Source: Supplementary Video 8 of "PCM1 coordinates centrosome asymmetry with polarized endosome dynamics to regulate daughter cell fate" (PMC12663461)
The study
The authors examine radial glia progenitors (RGPs), the neural stem cells of the embryonic zebrafish forebrain. They ask how the pericentriolar protein Pcm1 relates to centrosomes, to endosomes carrying a Notch ligand, and to the fate of daughter cells, using live imaging, expansion microscopy and pcm1 knockdown or knockout.

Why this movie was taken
It belongs to a clonal analysis in which sparsely labelled RGPs are followed for hours in living Tg[HuC-GFP] embryos. H2B-mRFP (red) marks nuclei of the labelled clone. HuC-GFP (green) marks neurons; the legend also lists Par-3-GFP, green at the apical side. Embryos received control or pcm1 morpholino; which applies here is not stated. Single panel after a title card: basal is up, posterior is right. Ovals and letters are the authors' annotations. Each frame is a projection of 10-15 planes, 1 µm apart; stacks were acquired every 6 min, from 20 to 36 hpf. The clock is in minutes. The legend gives a 10 µm scale bar.

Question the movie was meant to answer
What does the tracked RGP do over time, and does any cell derived from it turn on the neuronal marker?

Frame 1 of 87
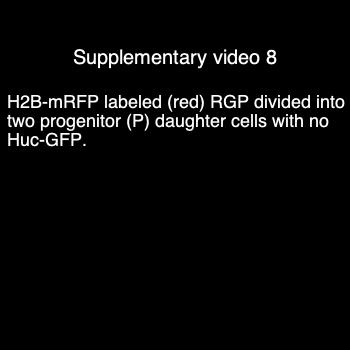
Radial glia progenitors are the neural stem cells of the embryonic zebrafish forebrain, each spanning the neuroepithelium from the ventricular (apical) surface to the basal side. In work on this and similar epithelia, the nucleus travels along that axis with the cell cycle and returns apically to divide. A division can yield two progenitors, a progenitor and a neuron, or two neurons. Notch signalling between daughters biases the choice: the higher-Notch cell tends to stay a progenitor, while the lower-Notch cell differentiates and moves basally. Apical Par-3 helps polarise this process, and the study asks whether Pcm1, by linking centrosomes to endosomes carrying Notch ligand, does too.

H2B-mRFP sits on chromatin and is inherited by both daughters, so it can report nuclear position, mitosis and lineage. HuC-GFP switches on in postmitotic neurons, so its appearance in a labelled cell would report commitment, after a lag for expression and fluorophore maturation. Its absence is weaker evidence, limited to the time filmed.

No tissue is visible yet, so the progenitor's state is unknown. The title card gives the authors' reading, a division into two HuC-negative progenitors, which the coming frames must support. Whether this embryo received control or pcm1 morpholino remains unstated.

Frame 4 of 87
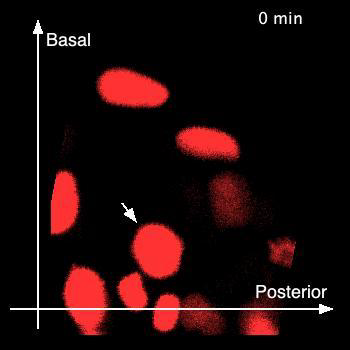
The tracked radial glia progenitor starts as one undivided cell, its single, smooth, rounded H2B-mRFP nucleus (arrow) lying a little basal to several labelled nuclei near the apical side. An even outline without separate chromatin masses fits interphase, but the signal is saturated, so condensed prophase chromatin could be hidden. If the cell behaves like other neuroepithelial progenitors, the nucleus will probably move apically before mitosis; one time point cannot show whether it is moving.

The scattered nuclei at different apicobasal levels are what a pseudostratified epithelium produces, with cells out of step in the cycle. Two nuclei far basally lie elongated across the apicobasal axis, unlike the taller ones below; they could be differentiating or superficial cells, but nothing here identifies them.

No HuC-GFP is detectable in any cell, so no neuron is reported in this volume yet. Nor is Par-3-GFP visible, leaving the apical surface inferred from the axis.

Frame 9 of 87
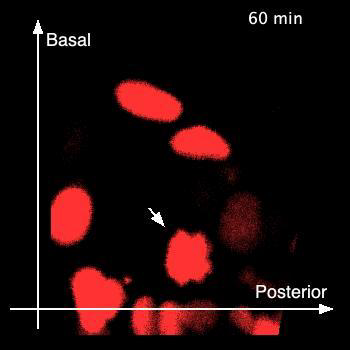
The tracked progenitor is still one cell, and by 60 min it may be entering mitosis: its H2B-mRFP outline has become knobbly, as condensing chromosomes in late prophase or prometaphase would make it. The path there was not smooth. The nucleus was indented at 24 min and lobed at 36 min, then a smooth oval again at 48 min, so those earlier shapes were reversible, probably a soft interphase nucleus squeezed by neighbours or pushed by its own cytoskeleton. The present lobes could be the same; two separating chromatin masses would settle it.

The nucleus shifted posteriorly more than its neighbours did, but its slight apical shift is no larger than theirs, so the apical migration I expected is not evident. Closer to the apical side, a dimmer labelled cell had clumpy chromatin at 24 min and two masses at 36 min, possibly a division.

HuC-GFP remains undetectable, as expected if these cells are still cycling, though absence alone does not prove it.

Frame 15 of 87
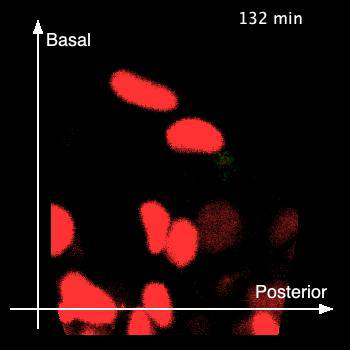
The tracked progenitor has completed chromosome segregation, so the knobbly nucleus at 60 min was indeed entering mitosis. Its H2B-mRFP chromatin narrowed into a ragged mass along the apicobasal axis at 72 min, probably a metaphase plate seen nearly edge-on, and was more compact at 84 min. Anaphase came within the next 12 min: two masses lay well apart at 96 min, then enlarged and smoothed as chromatin decondensed and nuclei re-formed. By 120 min the sisters had come back into contact, probably as the cells reshaped after division.

They separated anteroposteriorly, implying a cleavage plane along the apicobasal axis. This does not settle fate: in other zebrafish work, such divisions can still partition Notch-ligand endosomes unequally. Level until 108 min, both nuclei then set off basally while neighbours hold: the anterior one moves about half a nuclear length by 120 min and its sister far less. At 132 min the anterior nucleus is narrower and leads by about a third of a nuclear length. Basal travel after division is shared by newborn neurons and G1 progenitors, so it does not indicate differentiation.

Neither daughter shows HuC-GFP, but it is too early to expect it. Faint GFP appeared far basally from 96 min, peaked around 120 min and weakened; its position suggests a neuron rather than apical Par-3, though not one of these daughters.

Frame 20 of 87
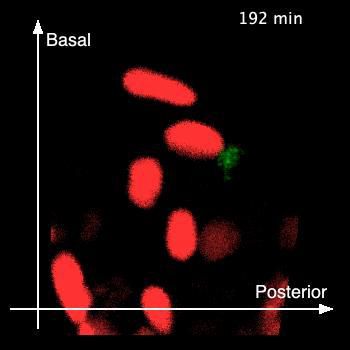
The two sisters now behave differently: the anterior daughter's nucleus keeps travelling basally while the posterior one edges only slightly that way. The anterior nucleus pulls ahead fastest from 132 to 156 min, when it is teardrop-shaped, broad basally with a narrow apical tail beside its sister. This suggests a soft nucleus squeezing between crowded neighbours, though whether its cytoskeleton or tissue crowding drives it is unknown. It then slows and regains an oval outline, reaching about one nuclear length basal to its sister by 192 min, while the sister lengthens slightly along the apicobasal axis.

In other neuroepithelia, both future neurons and cycling progenitors in G1 move basally, so position alone does not reveal fate. Neither daughter shows HuC-GFP.

The basal GFP signal vanished by 156 min and returned brighter at 168 min in nearly the same place. A neuron or process re-entering the projected planes is likelier than such rapid new expression; it contains no visible H2B-mRFP nucleus.

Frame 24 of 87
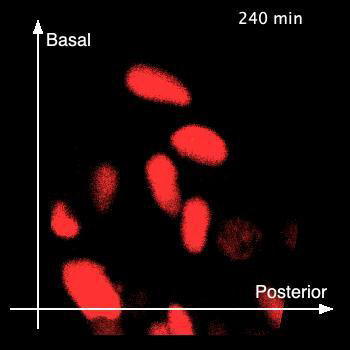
The anterior daughter has stopped its basal migration, so the two sisters are no longer moving apart. Its nucleus holds roughly the same apicobasal level, turning from an oval into a narrower wedge with a tapered apical end. The posterior sister makes a small basal shift by 204 min and then holds. With the sisters also closer along the anteroposterior axis, the anterior cell's lead now looks less like a commitment to leave. Both drift posteriorly, but deeper neighbours do too, so tissue movement probably contributes.

Other progenitors remain active. A dim nucleus anterior to the pair moves steadily basally, as in interkinetic migration, brightening probably as it enters the projected planes. Posterior to the pair, a dim smooth nucleus becomes clumpy at 216 min, bar-like at 228 and ragged and rounded at 240, possibly a metaphase plate that then turned; no separation is visible.

Neither daughter shows HuC-GFP about 2.5 h after anaphase, which does not yet exclude later differentiation. The separate GFP-positive structure fades by 204 min and is gone at 216, again fitting a process leaving the imaged depth.

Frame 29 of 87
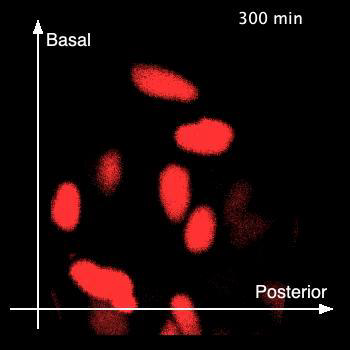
The two daughters are behaving like a matched pair. After a small basal excursion at 252 min, both nuclei drift apically by about a third of a nuclear length while the more basal neighbours hold or edge basally, so this is not simply whole-tissue drift. The anterior cell keeps its basal lead but loses its tapered end and becomes oval, probably as crowding around it eases. Its stalled position weakens the case that it is leaving as a neuron. The apical shift could begin the return to divide, but it is too small to tell. Neither shows HuC-GFP about 3.5 h after anaphase.

The dim progenitor posterior to them was indeed in mitosis: its ragged chromatin at 240 min becomes two separated masses by 252. These draw together by 264 and enlarge into paired nuclei, the anterior one more basal, repeating the tracked cell's sequence.

The dim nucleus anterior to the pair dips apically and fades, then turns basal and brightens by 300 min, so its earlier basal travel was not one-way.

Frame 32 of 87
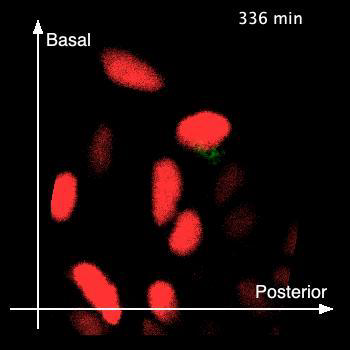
The two daughters remain interphase progenitor-like cells about 4 h after anaphase, with smooth H2B-mRFP nuclei, no chromatin condensation and no detectable HuC-GFP. The anterior nucleus lengthens along the apicobasal axis by 312 min and tapers apically again by 336, so its rounding was temporary, probably as neighbours press on a soft nucleus. The apical drift I noted does not build into a return for division. Both cells move anteriorly at 336 min, but so do most neighbours, so this is tissue or embryo displacement.

The later-dividing pair posterior to them resolves into two distinct nuclei by 324 min, the anterior one now more basal, so its daughters also separate along the apicobasal axis. The dim anterior nucleus continues steadily basally while fading, probably leaving the imaged depth.

A patch of GFP appears at 336 min against the apical side of the transversely oriented basal nucleus. That cell may be starting HuC expression, or a neighbouring neuron's process may be entering the volume; it does not surround either daughter.

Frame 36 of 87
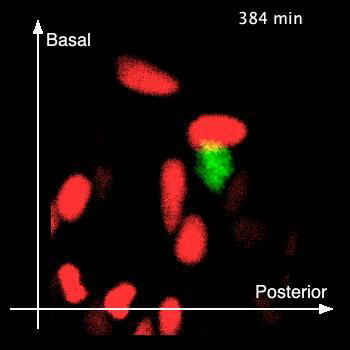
A third progenitor, apical and anterior to the tracked pair, divides. Its elongated chromatin turns ragged by 348 min and forms an irregular apicobasal bar, probably a metaphase plate, by 360. By 372 it has split into two facing masses, which spread farther along the anteroposterior axis by 384. A thin projection trailing from the anterior set at 372 is gone by 384, probably a late-retracting chromosome arm. As in the tracked division, the cleavage plane contains the apicobasal axis.

The basal GFP grows and brightens steadily from 336 min into a soma-sized body tapering apically, so a mere passing process now looks unlikely. HuC-GFP should fill a whole neuron, yet overlap with the adjacent nucleus is confined to its apical edge. An unlabelled neuron alongside is therefore probable, although saturated H2B-mRFP could mask GFP within that nucleus.

The tracked daughters remain in interphase and HuC-negative 4.8 h after anaphase. The anterior nucleus narrows further, still with little net travel.

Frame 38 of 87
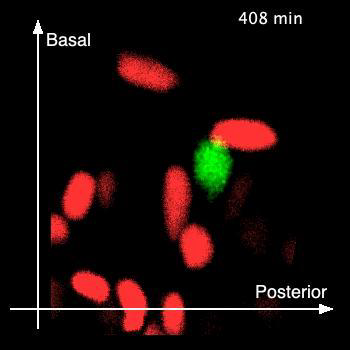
The GFP-positive cell now separates from the transversely oriented basal nucleus. That nucleus slides posteriorly by nearly half its length while the HuC-GFP soma stays put, leaving their overlap as a small corner at 408 min. Reporter inside that cell should have travelled with it, so an unlabelled neuron alongside is now the stronger reading. The neuron rounds at 396 min and shows a short apical taper again at 408, perhaps an apical process moving in and out of the imaged planes.

The third progenitor's daughters leave mitosis. Their chromatin smooths and enlarges, and the sisters draw closer as the anterior one turns and moves posteriorly. This repeats the re-approach seen in both earlier divisions.

The tracked daughters remain HuC-negative and in interphase 5.2 h after anaphase. Both shift slightly apically, too little to call a return to divide. The anterior nucleus widens a little but dims, probably moving partly out of the imaged depth, so its signal loss says nothing about fate.

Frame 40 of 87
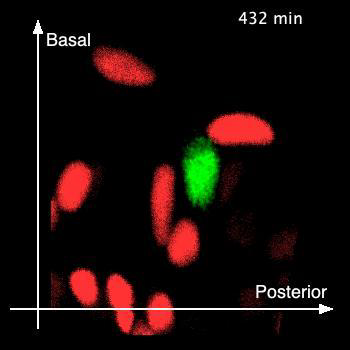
The HuC-GFP neuron is elongating along the apicobasal axis while staying a separate cell from its H2B-labelled neighbours. Its soma reaches farther apically by 432 min, with the strongest reporter in its middle and apical parts. This could be the cell body moving or a broader part of it entering the imaged planes. It still touches the transversely oriented nucleus, but their overlap is gone from 420 min. This further supports an unlabelled neuron, though saturated H2B-mRFP could hide weak GFP.

Both tracked daughters remain in interphase and HuC-negative about 5.6 h after anaphase. The anterior nucleus becomes a longer, slimmer spindle, probably pressed by its neighbours, and keeps its basal lead. The sisters shift anteriorly, as do the neuron and the more apical nuclei, so tissue drift explains most of that movement.

The third progenitor's anterior daughter rotates steadily from oblique to nearly apicobasal beside its sister, consistent with the cell regaining its epithelial alignment after division.

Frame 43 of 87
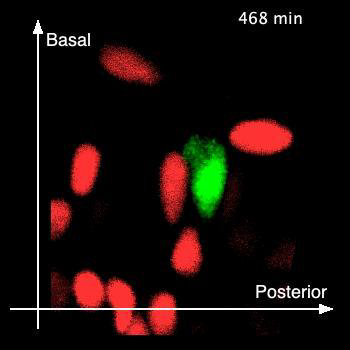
The daughters begin to separate along the apicobasal axis again. The anterior nucleus shortens and shifts basally, while its sister moves slightly apically and becomes a teardrop with a narrow basal tip, opening a gap between them by 468 min. A more anterior labelled nucleus rises by a similar amount, whereas posterior neighbours shift apically, so local tissue shear may contribute. Renewed basal travel reopens the question of whether the anterior cell is leaving, but both nuclei stay smooth, without HuC-GFP around either, about 6.3 h after anaphase.

The HuC-GFP neuron pulls clear of the transversely oriented nucleus, which slides farther posteriorly without carrying any reporter, strengthening the case that the neuron is unlabelled. It shows a thin apical wisp at 444 min, probably a process, gone by 456. At 468 min a dimmer lobe appears basal and anterior to its bright core, touching the anterior daughter's basal end. This may be a second neuron or another part of the first entering the planes; contact alone does not assign it to the daughter.

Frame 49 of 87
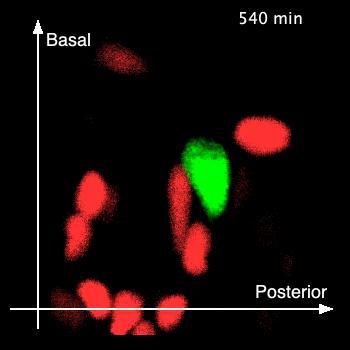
The renewed basal travel of the anterior daughter does not last, which weakens the idea that this cell is leaving as a neuron. Its nucleus moves back apically between 480 and 492 min, meets its sister, then largely holds its level while stretching into a slim spindle with a tapered apical end. The sister's level barely changes, so whole-tissue drift cannot explain the reversal. A labelled nucleus farther anterior also turns, moving steadily apically by about half its length by 516 min, so local tissue movement may contribute to both. Neither daughter condenses its chromatin or shows cell-filling HuC-GFP about 7.5 h after anaphase.

The HuC-GFP neuron's dimmer lobe overlaps the anterior daughter's basal edge at 480 min, over about a tenth of her nucleus, and the overlap vanishes by 492 as her nucleus moves apically; only a thin trace returns from 528. The neuron rounds at 492 min, then tapers apically again by 540, and the lobe blends into this one soma, so it was probably part of the same cell. No GFP travelled with her nucleus and the soma did not follow it, which argues that their contact is between neighbours and that the neuron is a separate cell.

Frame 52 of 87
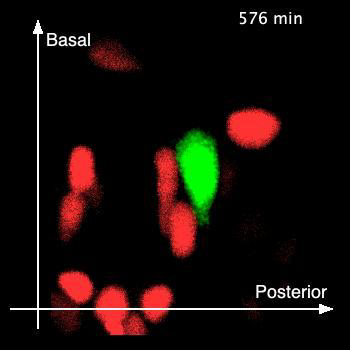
The HuC-GFP neuron extends an apical taper, growing longer and slimmer along the apicobasal axis. Its reporter-filled apical end lengthens gradually from 552 min and becomes a dim, narrow tip beside the posterior daughter at 576. In many neuroepithelia, young neurons keep an apical process for a time, so this is probably a retained process coming into view or part of the soma narrowing into one. Because earlier tapers came and went, new outgrowth is not established.

The tracked daughters stay in interphase, HuC-negative about 8.1 h after anaphase. The posterior nucleus loses its notch by 552 min, another reversible deformation. Both nuclei shift basally and anteriorly at 576; most neighbours do too, so drift explains much of it. They go slightly farther basally than the deeper nuclei, but together, so their relative positions barely change. The two nuclei farther anterior rise more, at least one reversing its earlier apical travel, which fits nuclei shuffling in a crowded epithelium.

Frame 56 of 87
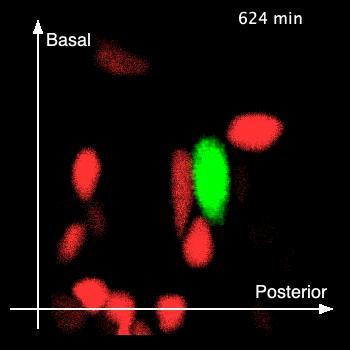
The two daughters draw apart along the apicobasal axis, and most of this comes from the posterior one. Its nucleus shifts apically by about a quarter of its length, becoming a pear with a narrow basal tip. Deeper progenitors also drift apically and posteriorly, so only a small part of this is its own movement, too little to call a return to divide. The anterior nucleus dips apically at 600 min, springs back by 612, then stretches into a spindle, ending at nearly its starting level. Both stay in interphase, without HuC-GFP filling either cell, about 8.9 h after anaphase.

The HuC-GFP neuron's apical taper overlaps the posterior daughter's edge at 588 and 600 min, then is gone by 612, leaving a blunt soma. That overlap is therefore probably a neuronal process passing over the daughter in projection, not reporter expression in her. The soma also overlaps a narrow edge of the anterior daughter at 588 min, clears her at 600 when her nucleus dips, and touches her again from 612. Signal that comes and goes with contact fits neighbours, not reporter made in her.

Farther anterior, the more apical of two neighbouring nuclei travels apically by over half its length, well beyond the drift, as interkinetic migration could produce.

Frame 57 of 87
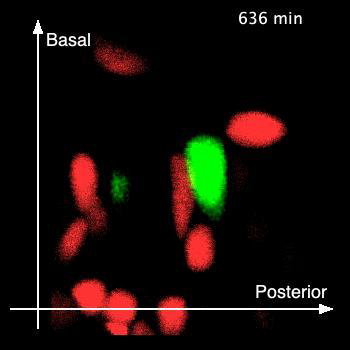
A second HuC-GFP-positive cell may be appearing, but not in the tracked clone. At 636 min a faint patch, smaller than a soma, lies between the anterior labelled nuclei and the daughters, with no H2B-mRFP nucleus inside it. It could be an unlabelled neuron starting expression or a neuronal process entering the imaged planes. The earlier neuron also began as a patch and grew, so persistence will help decide.

That established neuron broadens basally and leans anteriorly, widening its contact strip along the anterior daughter's posterior edge from about 6% to about 15% of her nucleus. The mixed signal is confined to this edge, and the rest of her nucleus is free of GFP. Reporter made by her should spread through the cell, so two neighbours overlapping in projection is the likelier reading.

Both daughters remain in interphase 9 h after anaphase. The posterior nucleus loses its basal tip and becomes oval, another reversible deformation, with only a slight apical shift.

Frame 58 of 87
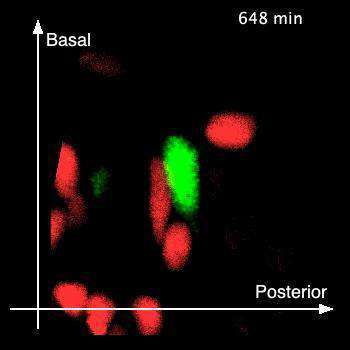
The whole tissue shifts anteriorly, carrying the daughters, the HuC-GFP neuron and the labelled neighbours by similar amounts, so embryo or tissue displacement explains most of this step. Relative to each other the daughters barely move: the anterior nucleus slips slightly apically and its sister slightly basally, closing the gap between them. Both remain smooth, in interphase, and without cell-filling reporter about 9.2 h after anaphase.

The mixed signal stays a thin strip where the neuron meets the anterior daughter, without spreading through her nucleus. That fits neighbours overlapping in projection, not her own HuC expression. The neuron narrows, and a faint apical wisp reaches beside the posterior daughter, probably the process seen earlier coming back into view.

The anterior GFP patch persists and drifts with the tissue, so it was not a one-frame flicker. It has dimmed instead of growing, giving no support yet to a neuron ramping up expression. The most anterior nuclei are now clipped by the field edge, so their shapes are no longer informative.

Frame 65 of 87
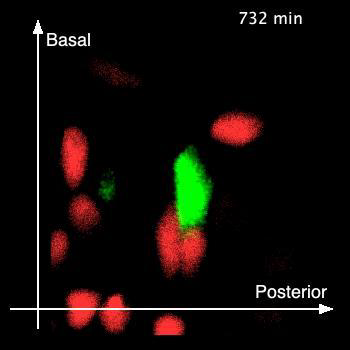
The anterior daughter gives up her basal lead: her nucleus travels apically by about half its original length, steadily from 648 to 732 min, and ends beside her sister, shorter and broader. The sister barely shifts and the transversely oriented basal nucleus holds its level, so this is more than drift. The HuC-GFP neuron also reaches apically, mostly by extending its apical end, so movement shared by these close neighbours may contribute. This could be the apical leg of interkinetic migration before another division, but both nuclei stay smooth, and local crowding could also push her. It further weakens the idea that she is leaving as a neuron.

As she slides past the neuron, the mixed strip on her edge shrinks almost to nothing by 696 min, then flickers only where her basal end still touches it. GFP does not travel with her, strongly supporting overlap between neighbours. From about 696 min the neuron's apical end instead overlaps the posterior daughter's basal edge, covering about a fifth of her nucleus by 720 and leaving the rest GFP-free. Neither daughter shows cell-filling reporter 10.6 h after anaphase.

The anterior GFP patch vanishes by 660, returns faintly at 708 and brightens by 732 min, so it was not continuously present as I had begun to think; it is probably a process crossing the imaged planes.

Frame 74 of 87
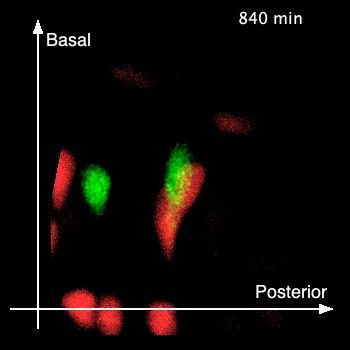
One daughter's nucleus moves rapidly basally again, re-separating the sisters. They draw together from 756 min and overlap as one mass by 780, probably stacked in depth. Between 804 and 828 min one emerges basally beside the neuron while the other stays apical and narrows to a tip. Its posterior position suggests the posterior daughter, but their overlap could have hidden an exchange. Neither condenses its chromatin, so the anterior daughter's apical travel did not lead to division.

The HuC-GFP neuron dims by 828 min, as does the transversely oriented basal nucleus, so both are probably leaving the imaged depth. Mixed signal now covers part of the basal daughter and extends faintly over her sister. Her posterior part is GFP-free, favouring overlap with the neuron and its apical taper, though weak reporter is harder to exclude here 12.4 h after anaphase.

The anterior GFP patch grows from 780 min into a soma-sized body without a labelled nucleus; I now read it as a second, unlabelled neuron, either ramping up expression or entering the planes.

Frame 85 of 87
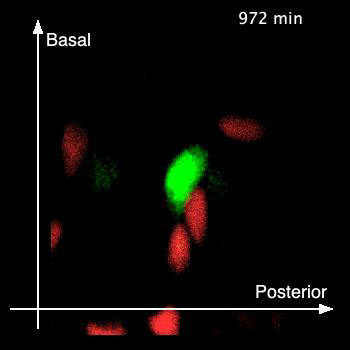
The basal daughter slides clear of the HuC-GFP neuron and proves free of reporter, which resolves my doubt about her mixed signal. Her nucleus moves apically by about half its length, mainly before 864 and again between 924 and 948 min, while the neuron keeps its level and brightens. No GFP travels with her.

The apical sister is harder to clear. A faint GFP streak, continuous with the neuron's tapered apical tip, runs down the middle of her nucleus. It is strongest at 852 min, almost absent at 900, stronger again at 936 to 948 and nearly gone by 972. Reporter made in her should fill the whole nucleus and accumulate, so a thin neuronal process crossing her in projection is the likelier source. Her nucleus meanwhile shortens, mostly by drawing in its basal end, and lies just apical to that tip.

Both nuclei remain smooth ovals about 14.7 h after anaphase. This supports the authors' reading of two HuC-negative daughters, but neither has divided again, so progenitor identity is inferred, and later differentiation stays possible.

The anterior GFP-positive soma brightens at 864 min and nearly vanishes by 900, too fast for reporter turnover; it probably left the imaged depth. Its earlier growth therefore need not have been rising expression. A faint GFP patch posterior to the basal daughter contains no labelled nucleus.

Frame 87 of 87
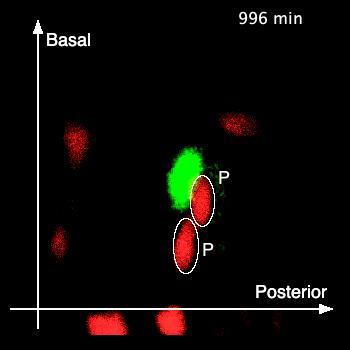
The tracked progenitor's two daughters end the movie as HuC-negative interphase cells, about 15 h after anaphase, and the authors mark both as P, presumably for progenitor. The faint GFP streak over the apical sister is gone by 984 min as the neuron loses its apical taper, which clears her and fits a neuronal process that had been crossing her. A thin mixed strip reappears where the basal daughter slides against the neuron, but the rest of her nucleus is GFP-free, so this is again probably overlap.

The basal daughter's nucleus climbs steadily by about a quarter of its length from 972 to 996 min, while the neuron stays level, so its last apical movement was again reversible. Its sister lengthens and shifts basally at 984 min, then returns. Such shuffling is probably crowding or interkinetic movement, and shows no sustained basal exit by either cell. The faint patch posterior to the basal daughter brightens at 984 min but stays outside her nucleus, and the faint anterior patch is gone, as expected if it was at the edge of the imaged depth.

The lineage therefore supports one division without detected neuronal commitment. Progenitor identity still rests on missing HuC, since neither daughter was seen to divide again, and later differentiation or any Pcm1 effect cannot be judged here.

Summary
Radial glia progenitors renew themselves or make neurons. In other work, Notch signalling between daughters biases this choice. Here, H2B-mRFP follows nuclei and inheritance, while HuC-GFP reports neuronal commitment.

The tracked progenitor's chromatin became knobbly by 60 min, formed a probable metaphase plate at 72-84 min and had segregated by 96 min. The sisters separated anteroposteriorly and came back into contact by 120 min. Both nuclei moved basally from 108 min, the anterior one much farther, pulling ahead fastest from 132 to 156 min. It stalled, and between 648 and 732 min returned beside its sister. The nuclei overlapped around 780 min; one moved basally by 828 min, then partly apically again. Both stayed smooth and in interphase to 996 min, probably shuffling through crowding or interkinetic movement.

Other labelled progenitors divided around 252 and 372 min. A HuC-GFP neuron became visible nearby from 336 min and grew brighter, but its reporter did not travel with either daughter's nucleus.

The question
The progenitor divided once, and neither daughter detectably turned on HuC-GFP in the following 15 h. Frames 10-12 (72-96 min) show the division; frames 24, 40, 47 and 70 show both nuclei free of reporter, and frames 86-87 show the final pair, with only a thin contact strip on the basal one. Mixed signal appeared at edges touching the neighbouring neuron (frames 44, 53-67 and 72-87), came and went with contact, and never stayed with a nucleus that moved. The hardest case was a faint streak down the apical daughter from 840 to 960 min; it joined the neuron's apical tip and was gone by 984. A possible identity exchange around 780 min does not change this, since both end HuC-negative.

The paper's companion movies show what a positive looks like: GFP fills the whole labelled nucleus and persists, from about 9.5 h after anaphase in the neuronal daughter of the mixed division, and within about 4 and 7 h in the two neuronal daughters. A 15 h negative is therefore informative, though those are three cells. The movie answers the HuC question clearly within its time window and detection limit, but progenitor identity only partly, because neither daughter divided again. Pcm1's role cannot be judged, since the treatment is unstated.

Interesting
A basal lead did not predict neuronal commitment. The anterior daughter led for about 9 h, then returned apically without HuC-GFP. In zebrafish retina, progenitor nuclei wander randomly for over 90% of the cycle, driven mainly by actomyosin (PMC2791877), so such reversals are expected of a progenitor and early basal position may be a poor proxy for fate. I am fairly sure of the reversal, less of its cause; membrane labelling with acute actomyosin inhibition could separate active transport from crowding.

The progenitor entered mitosis without evident apical migration, basal to several labelled nuclei, whereas the mother nuclei in both companion movies moved apically first. It may have divided away from the ventricle, or the apical surface may curve out of the imaged volume. Non-apical divisions followed live in the zebrafish telencephalon made two neurons (PMC5356445), which fits poorly with these HuC-negative daughters. Confidence is low, because no Par-3-GFP was visible. Imaging ZO-1 and centrosomes in three dimensions would test this.

Neither daughter divided again in 15 h, longer than the 4-11 h cycle reported for zebrafish retinal progenitors (PMC2791877), though forebrain cycles may differ. This could mean a slow cycle, quiescence or commitment before HuC appears. The absence of mitosis is moderately certain given 12 min between the movie's frames; its meaning is open. A PCNA or FUCCI reporter, longer imaging and her4/Notch reporters would distinguish these.

